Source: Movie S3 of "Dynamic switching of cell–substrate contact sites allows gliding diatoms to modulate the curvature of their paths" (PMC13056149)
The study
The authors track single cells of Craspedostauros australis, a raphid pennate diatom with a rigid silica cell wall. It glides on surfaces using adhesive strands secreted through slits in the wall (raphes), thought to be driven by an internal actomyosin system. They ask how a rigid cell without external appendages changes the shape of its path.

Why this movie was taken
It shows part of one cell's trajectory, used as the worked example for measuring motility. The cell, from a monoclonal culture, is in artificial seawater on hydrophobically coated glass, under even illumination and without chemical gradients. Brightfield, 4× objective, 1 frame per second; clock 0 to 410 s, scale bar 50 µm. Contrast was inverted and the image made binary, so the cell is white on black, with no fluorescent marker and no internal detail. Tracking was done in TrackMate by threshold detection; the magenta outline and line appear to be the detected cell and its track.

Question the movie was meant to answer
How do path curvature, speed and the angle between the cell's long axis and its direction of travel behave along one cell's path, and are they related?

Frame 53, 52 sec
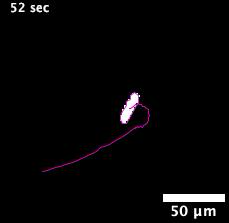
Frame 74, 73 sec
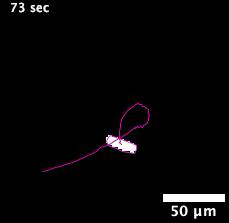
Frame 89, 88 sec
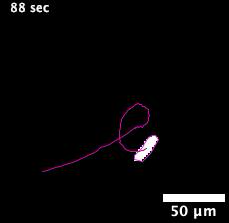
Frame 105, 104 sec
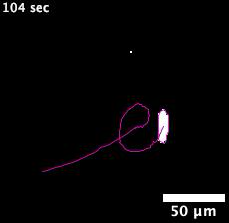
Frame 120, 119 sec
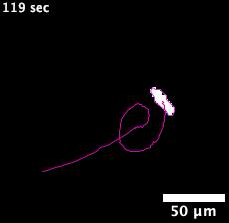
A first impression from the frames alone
The front half tracks along the body axis while the rear skids outward, as if guided by one point ahead of centre. Seen: on most broad arcs the leading pole moves within about 5-10° of the axis while the rear slips outward by 15-35°, and the axis always points inside the curve. The point moving straight along the axis lies about 7-12 µm ahead of centre in a cell about 27 µm long. Inference: grip or guidance sits mainly under the leading raphe half, with a weakly held rear. Geometry then ties misalignment to curvature (sine of misalignment approximately guide distance divided by radius), so their tight correlation may reflect one contact location and not two regulated variables.

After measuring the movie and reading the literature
Turning diatom steers from one gripping half
When this gliding diatom turns, one spot ahead of its middle moves almost straight along the body while the rear swings outward; in two other cells filmed so that contact with the glass shows, that spot lay in the gripping half during turns, and in one of them this was the rear half.

First, what is missing: no image shows where the cell in this movie touched the glass, and the one contact-imaged cell that travels while turning grips by its rear half. The proposed front grip is therefore an inference for this cell and not a rule.

A raphid diatom is a rigid box that pulls itself along on sticky strands, so how it turns should depend on where it grips. The first reader saw the front follow its own axis while the rear skids outward, as if guided from one point ahead of centre.

The skid is real in this cell. On broad arcs the front pole moves 1-5° off the axis and the rear 21-32°. In the tight loops the pivot lies inside the front half, 6-8 µm ahead of centre, so the front pole swings inward too. Sideways velocity follows turning rate at r = 0.95; time-shifted controls do not. A second cell has a guide point 6-8 µm ahead in 7 of 7 tight-loop windows, but not on its slow approach.

A single midline point does not fit the whole record: it drifts forward and leaves the cell in the straight lead-in. A fixed point near 6.4 µm plus a few degrees of tilt does better than a drifting point at three smoothings, and predicts the lead-in that was not fitted. The tilt is less secure: it ranges from 3 to 7° between segments, and pixelation alone gives about 1°. The point also shifts by up to 1-2 µm between segments.

The other movies allow the test the reader asked for. The zero-sideslip point, computed from outlines, fell in the gripping half in 9 of 9 turning windows of one cell and 11 of 11 of another. That is two cells, with dependent windows selected for clear turning; several slow or two-sided windows disagreed. In the first cell the gripping half was the rear.

The source paper already states that the back spins around the leading apex, that cells pivot on a short raphe segment, and that either half may detach. It plots offset against curvature and fits this cell's curve with an empirical exponential. Pivoting about one end is described in other diatoms. What is left is modest: a measured guide distance, a geometric reason for the correlation in one cell, and agreement with imaged contact in two. Whether the grip stays put while curvature falls three- to four-fold needs contact imaging of a spiralling cell.

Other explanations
1) Guide point creeping forward as the spiral opens (the paper's shifting active segment). For: the one-point estimate drifts 6 to 12 µm. Against: a point moving linearly in time, without tilt, does worse than fixed+tilt at all three smoothings (cross-validated R2 0.67, 0.54, 0.16 against 0.93, 0.89, 0.70), predicts 0.11-0.12 in the lead-in, and adding movement to the tilt model does not help. Shifts of 1-2 µm remain possible. Likelihood of a large creep 0.2. 2) Tilt is an outline artefact or a silhouette axis differing from the raphe axis. For: 1.1-1.4° arise in tilt-free synthetic cells; S5 shows no tilt on its straight approach; tilt varies between segments. Against: S4 rendering gives 6.1-6.3°, though from the same source pixels. Likelihood 0.4; if so, the fixed point still stands but has no bearing on raphe direction. 3) Sideslip from smoothing or pixelation: synthetic zero-distance cells return 0.4-0.7 µm; under 0.03. 4) Grip always under the leading half: refuted by S6. 5) Two-branch gliding with unequal grip in wide turns: not distinguishable in S3; 0.35.

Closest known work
Nearest: PMC13056149 (source, opened): same cell; leading-apex spin, pivoting about a short raphe segment and either-half contact are stated. Left as new: the measured guide distance, the geometric reading of the offset-curvature curve (one cell), and the match of the kinematic point to imaged contact (two cells). PMC11962607 (opened by keyword passages): five other species; pivots described as rotation of a partly adhered cell using the trailing end, modelled at half a cell length; no curvature-dependent pivot distance in those passages. PMC11420354 (passages): myosins in leading and trailing halves of C. australis; no pivot kinematics found. PMC10547550 (passages): diatom forces; not this. Plasmodium papers seen only as search hits, not opened.

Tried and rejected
Front grip as a rule (S6, 9 of 9 windows rear). Near-aligned leading pole in the tight loops. One midline point for the whole record, and a point drifting linearly without tilt. Two contact-movie segmentations in which drawn tracks captured the mask (a check S7 values for slow windows were interpolated across missing frames and are not used). After static-trail subtraction, S6 is usable to about frame 168 and S7 to about frame 136; some late S7 outlines are over-long (38 µm at frame 128), so its last windows are weaker. S5 after frame 160 not used: reversal and trails; there the point falls at -1 and -10 µm relative to the original front, and on its near-straight approach (frames 15-44) at -3 to -5 µm with slow turning. S1 judged too coarse for body axes from one frame.

